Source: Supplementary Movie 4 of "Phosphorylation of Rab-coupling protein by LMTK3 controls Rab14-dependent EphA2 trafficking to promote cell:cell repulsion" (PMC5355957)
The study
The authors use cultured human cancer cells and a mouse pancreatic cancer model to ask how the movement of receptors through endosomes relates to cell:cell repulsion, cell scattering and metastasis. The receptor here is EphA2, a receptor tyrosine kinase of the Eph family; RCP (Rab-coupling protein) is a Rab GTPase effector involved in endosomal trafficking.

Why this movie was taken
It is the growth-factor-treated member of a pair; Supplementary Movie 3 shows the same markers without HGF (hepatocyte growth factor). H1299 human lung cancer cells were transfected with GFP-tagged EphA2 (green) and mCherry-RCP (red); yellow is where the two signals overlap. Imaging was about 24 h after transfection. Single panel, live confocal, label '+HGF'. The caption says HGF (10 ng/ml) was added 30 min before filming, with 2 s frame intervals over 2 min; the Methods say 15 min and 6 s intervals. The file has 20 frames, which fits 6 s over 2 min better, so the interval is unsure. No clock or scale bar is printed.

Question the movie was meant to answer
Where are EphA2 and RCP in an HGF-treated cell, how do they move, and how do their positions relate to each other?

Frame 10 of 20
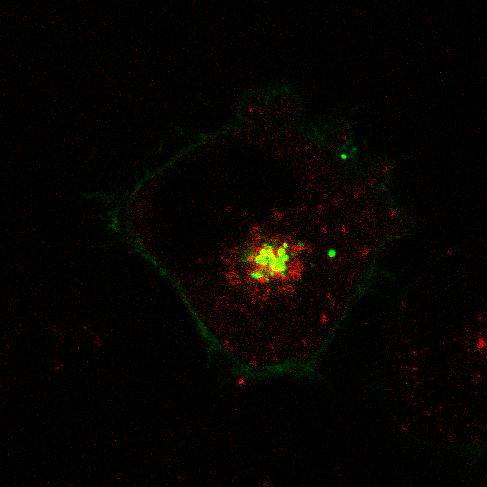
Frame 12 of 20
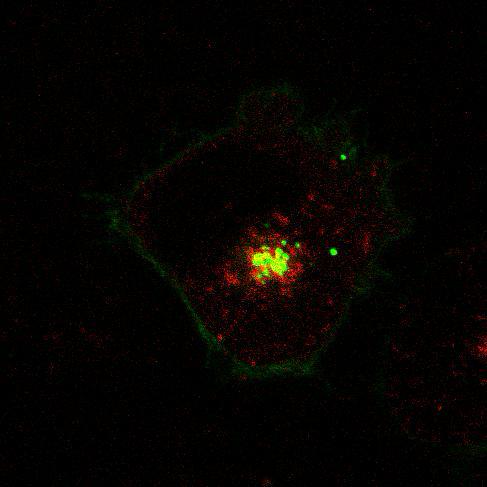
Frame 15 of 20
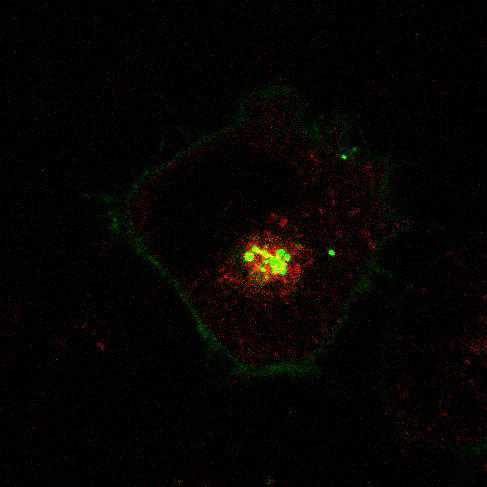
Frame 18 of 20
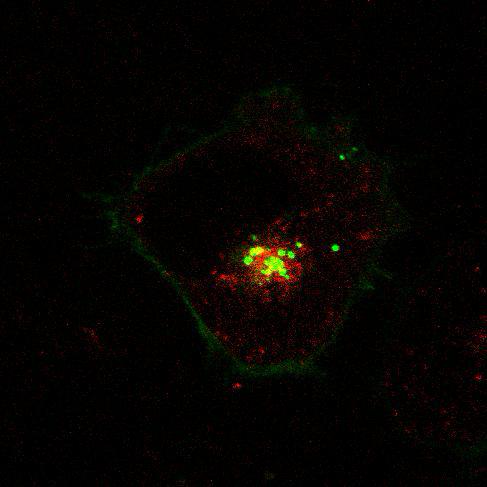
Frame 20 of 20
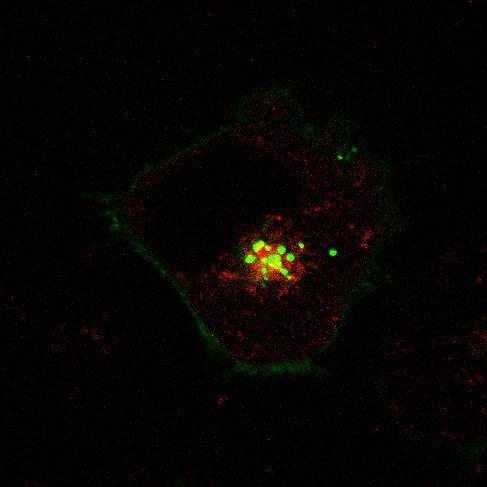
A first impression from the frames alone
Compact cluster resolves into a rosette of round EphA2 bodies with RCP between them. Seen: the EphA2 core is a fused, lobed mass up to about frame 10. Rounded lobes appear by frames 13-14, and by frames 18-20 it is a set of separate round bodies of similar size. RCP lies in several gaps and on the central mass, while several outer bodies look EphA2-rich and RCP-poor. Earlier loosening at frame 10 was partial; the later separation is stronger and lasts to the end. Inference: EphA2 may be sorting into domains or endosomes with less RCP, or crowded endosomes may be spreading apart. Slow focus drift into a plane where bodies are better resolved is a serious alternative.

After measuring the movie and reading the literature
Crowded receptor-carrying endosomes drift apart near the nucleus
In one growth-factor-treated cell, a tight clump of EphA2-carrying endosomes beside the nucleus loosens over about 40 seconds while the surrounding RCP cloud does not measurably spread, which looks like ordinary shuffling of endosomes and not receptor being sorted away from RCP.

The decisive tests, z-stacks and repeat +HGF cells with unclipped channels, cannot be run on these files. What follows concerns one cluster in one cell, with clear separation in five frames.

EphA2 forms a bright clump beside the nucleus within a wider RCP cloud. The reader saw it become separate round bodies. That is partly right. From frame 16 the largest piece falls from at least 0.80 of the bright area to 0.54-0.72. EphA2 spread rises in 8 of 8 analysis settings while RCP spread stays put; an imposed 1.225-fold RCP expansion is detectable. But the split vanishes at low thresholds, the central mass still holds about 60% at frame 20, sizes differ widely, and the clump had tightened before loosening. Lobes were visible by frames 9-10.

Focus was the serious rival. The isolated body keeps its size and membrane contrast is nearly flat from frame 10. Blurring late frames destroys edge sharpness before it reproduces the compact clump. Three bodies were followed moving apart sideways. Yet a peripheral spot dims, and one plane cannot exclude bodies moving in depth.

Sorting away from RCP is not supported, though not excluded. RCP falls outward, so departing bodies look RCP-poor because of where they are. Against masks rotated around the RCP centre, outer EphA2 area in frames 16-20 is not RCP-poor. Going the other way, one upper body is below its same-radius gaps, and detrended correlation is low late, though it was as low at frames 5-8. Green clipping and colour bleed limit every such ratio.

In the single HGF-free EphA2/RCP movie, separate EphA2 bodies rearrange around an RCP core, so rearrangement does not need HGF. Break-up of a fused mass occurs in none of the three other movies. Two wild-type +HGF cells in Figs 5b and 6b look largely resolved from time zero; a mutant-EphA2 +HGF cell shows changing lumps.

The paper reports apposed endosomes with overlapping and non-overlapping domains, and moving vesicles. Its stills of this movie stop near frame 15, before the clear separation. Dissociation of endosome clusters is known after actin washout, and EphA2 exchange through a pericentriolar compartment is known. What is left is small: EphA2 bodies spread while RCP did not, once. Cause, pre-existence of the bodies and any role of HGF are untested.

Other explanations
1. Focus change as sole cause: about 12%. For: single plane; one peripheral green spot dims from about 7200 to 5000 between frames 12 and 20; late edge sharpness is slightly higher (36-40 against mostly 32-38); bodies moving in depth cannot be excluded and may contribute. Against: isolated-body size shows no trend (2.9-3.5 px), membrane contrast is nearly flat from frame 10, RCP texture is steady; blurring frames 19-20 by 3 px still leaves radius 13.6-13.7 against 12.5 at frame 10, while sharpness falls to about 15 against 34 measured.
2. Sorting of EphA2 away from RCP: about 8%. For: detrended EphA2-RCP correlation falls from 0.34 (frame 10) to 0.06-0.09 (frames 17-20); one upper body is below same-radius RCP; colour bleed could hide depletion. Against: the correlation was already 0.00-0.08 at frames 5, 6 and 8; outer EphA2 area is not RCP-poor against rotated masks in frames 16-20.
3. Fission of one large endosome: about 8%. For: short links late. Against: lobes beforehand. Not testable at this resolution.
4. Display, bleaching or splice artefact: about 2%. Mean intensities are steady in both channels.

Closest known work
Nearest: PMC5355957 (source, opened in passages and figures): same cell and markers; reports moving vesicles and apposed endosomes with overlapping and non-overlapping domains. Left as new: only the late loosening of EphA2 bodies inside a steady RCP cloud, in one cell.
PMC3098849 (opened in passages): clusters of EGF endosomes dissociate on latrunculin washout in HeLa cells. Same kind of event; drug-induced, different receptor, no RCP.
PMC4560775 (opened in passages): EphA2 exchanges between the plasma membrane and the Rab11-positive pericentriolar endosome at rates of order 10^-3 per second. Same receptor and compartment class; no RCP, HGF or cluster geometry in passages read.
Seven searches gave no closer title or abstract in the open literature.

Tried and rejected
Component counts at thresholds 40-90: weak or no split. First membrane box was misplaced and is ignored; replaced by a mask. Tracking of the right pair fails before frame 15. Fall in raw correlation (0.54 to 0.33) not taken as sorting, since detrended values were as low at frames 5-8. R/G ratio alone rejected: RCP falls with radius and green is clipped. Rotated-mask RCP excess not taken as enrichment: colour bleed is of similar size. Cluster radius in Movies 3, 5, 6 is dominated by scattered bodies, so it is not a matched control.

